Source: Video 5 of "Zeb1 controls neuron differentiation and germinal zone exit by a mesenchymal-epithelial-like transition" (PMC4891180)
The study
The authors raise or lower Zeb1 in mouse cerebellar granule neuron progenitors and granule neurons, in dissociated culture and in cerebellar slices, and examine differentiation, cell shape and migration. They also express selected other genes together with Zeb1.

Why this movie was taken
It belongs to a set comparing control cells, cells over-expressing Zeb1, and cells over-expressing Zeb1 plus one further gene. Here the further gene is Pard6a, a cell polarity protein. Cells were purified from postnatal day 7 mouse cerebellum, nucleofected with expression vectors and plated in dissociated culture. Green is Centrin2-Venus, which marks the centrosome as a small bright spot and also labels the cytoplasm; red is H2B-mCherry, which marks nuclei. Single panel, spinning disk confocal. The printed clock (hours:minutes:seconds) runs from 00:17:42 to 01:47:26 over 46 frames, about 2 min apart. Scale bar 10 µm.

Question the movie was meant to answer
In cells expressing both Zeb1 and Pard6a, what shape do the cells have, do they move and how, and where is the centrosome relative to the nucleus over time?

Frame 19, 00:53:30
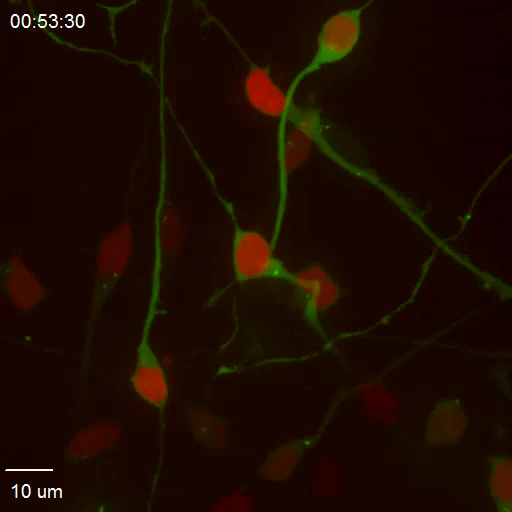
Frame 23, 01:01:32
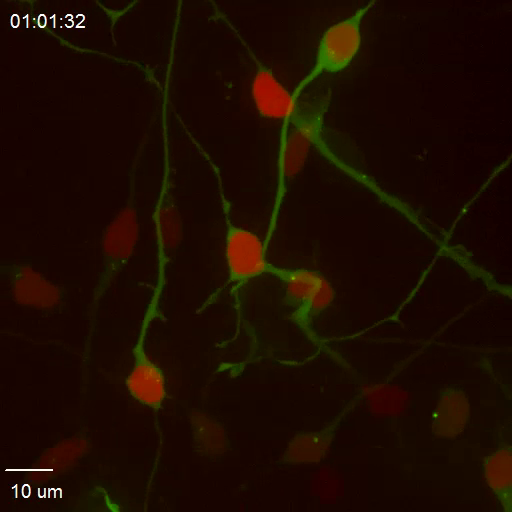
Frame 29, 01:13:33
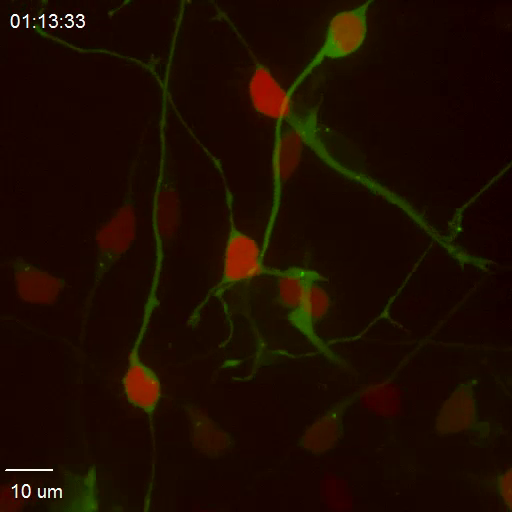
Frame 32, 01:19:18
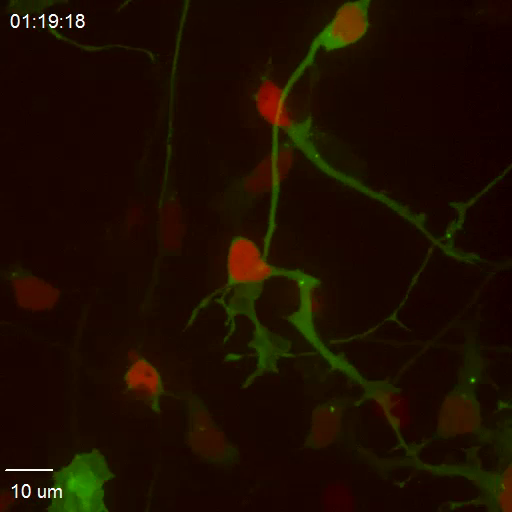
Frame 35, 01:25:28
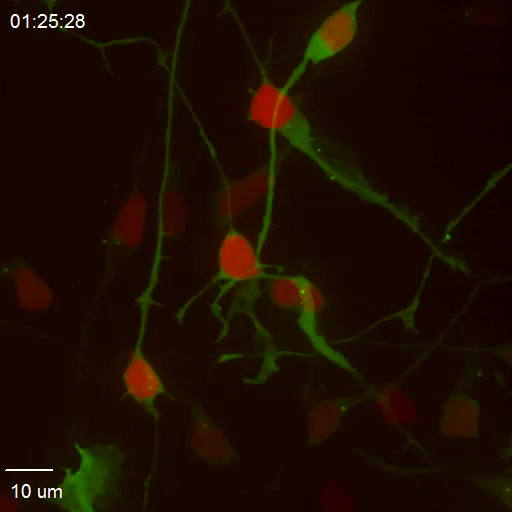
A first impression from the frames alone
Centrosome leaves with a package of cytoplasm while the nucleus stays behind. Seen: after two ordinary steps, the bright Centrin2-Venus spot keeps advancing, from about 6 µm to about 30 µm from the nuclear centre, while the nucleus only beaks, rounds up and drifts back. From about frame 40 the cytoplasm around the spot has a blunt rear that also moves down the process, joined to the soma region by a thin strand or none. It looks like a soma without a nucleus. Established: in granule neurons the centrosome usually advances a few micrometres and the nucleus then closes the gap. Inference: with nucleus-centrosome coupling lost, the leading process may keep moving as a centrosome-containing, nearly anucleate unit. This would mean that Zeb1 plus Pard6a can permit centrosome advance without restoring nuclear traction. The main alternative is that the spot and thick process belong to another cell overlapping the dim nuclei.

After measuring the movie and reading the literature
Centrosome and cytoplasm travel far ahead of nucleus
In one cultured young neuron the centrosome, inside a thick stretch of cytoplasm, moved about 30 µm away from a nucleus that stayed behind, and a similar gap in one cell of a second movie had begun to close when that movie ended.

What could not be tested comes first. There is no z-stack, bleaching or motor imaging, so ownership rests on following the spot, and the cause of the separation is untested. One movie per condition allows no claim about Pard6a.

A migrating granule neuron normally moves in two strokes: centrosome and organelles enter a swollen leading process, then the nucleus follows. In one neuron expressing Zeb1 and Pard6a the first stroke goes on while the second fails. The two travel together at first. After frame 22 the gap widens, pauses at 12-14.5 µm, and reaches 29.7 µm at the end. The nucleus hovers, then retreats after about frame 32. In the closing frames they move in opposite directions, so drift cannot make the gap. By eye, a blunt-ended stretch of cytoplasm around the centrosome also moves down the process.

Several measurements limit the word package. The soma rim keeps its brightness, the cytoplasm near the spot was equally bright at the start, and object area does not grow. The neck ends at about half its level in the first ten frames, not only 70% below its later peak. A thread remains, perhaps shared with neighbouring cells, so a cut is not shown. My first tracker, without seeds, found no separation because it jumped to another neurite.

The reader's loss of coupling is one possibility. In Video 7 (Zeb1 with Chl1) one cell shows a gap growing from 8 to 31 µm, then shortening to 21 µm, mostly because the spot moves back; the nucleus becomes a teardrop and moves forward only in the final frame. So shortening is seen in one of two events. A third, in Video 6 (Pard3a), is probable and had no package. No clear case was found in sampled frames of Zeb1-alone or control movies, but control Video 3 has an ambiguous swelling.

My best reading is an over-extended first stroke with a stalled nucleus. A bent path across neighbouring cells or weak nuclear pull could cause it; both are inference. The source paper calls such migrating cells typical and, in the passages and two figures opened, gives no centrosome distances. The nearest opened paper reports weaker nucleus-centrosome coupling in Nesprin-2-deficient granule cells. What is left as new is narrow: two rescued neurons with gaps near 30 µm, in movies labelled as typical. Counting gaps above 15 µm across conditions would decide whether this matters.

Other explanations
1. Spot and process belong to a dim overlapping cell: about 8%. For: projected overlap, no z-stack, hand-seeded tracking, four weak frames. Against: process joins the bright soma at f1; spot followed from the bright nucleus; dim cells have faint rims and own faint spots. 2. Lasting loss of nucleus-centrosome coupling: about 15%. For: nucleus retreats, gap never closes in Video 5. Against: gap shortens in Video 7. That it is caused by Zeb1+Pard6a is untested: 1 cell here, 1 cell with Chl1. 3. Scission to an anucleate fragment: about 7%. For: blunt rear, thin late neck. Against: a thread still leaves the rear at f43-f46, but it may be a trailing fibre or a neighbour's rim. 4. A second centrosome or detached centriole stays at the soma: about 5%, not excluded; a yellow streak lies at the nuclear edge in f21-f31, where a neighbour's neurite crosses. 5. Drift, focus or decoding artefact: excluded for the growing gap.

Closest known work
Nearest opened: PMC11310688 (passages), cerebellar granule cells; Nesprin-2 mutants have slower nuclear migration and weakened nucleus-centrosome coupling, with distances quantified. Same: cell type and separation. Differs: mutant, fixed-cell distances; no moving package in passages read. PMC5532600 (passages), review: in cortical neurons myosin II inhibition blocks nuclear but not centrosomal advance. Same: centrosome moves without nucleus; differs in cell and cause. PMC5331215 (passages), granule neurons with the same two reporters: centrosome enters an engorged proximal leading process before nucleokinesis; no 30 µm gap in passages read. PMC8353494 and PMC4289176: abstracts only. PMC2000450 (Umeshima 2007) could not be opened, so it may already contain long gaps. Left as new: only the size and course of the gap in 2 rescued granule neurons.

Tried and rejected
The first automatic tracker jumped to a neighbour's crossing neurite from frame 5 and reported no large separation (5.4-10.9 µm to the end); overlay of the seeded track shows why, but the separation therefore depends on eye-read seeds. Phase-correlation drift was inconsistent and not used. Connected-object area does not show package growth. Video 3 has a swelling ahead of a red nucleus with ambiguous owner, and a spot at its rear only in the last frame; it weakens any claim that control cells lack such packages. Video 6 excursion, about 26 µm at f13 and back at the nucleus by f22, was read by eye. No comparison of conditions is possible with one movie each.

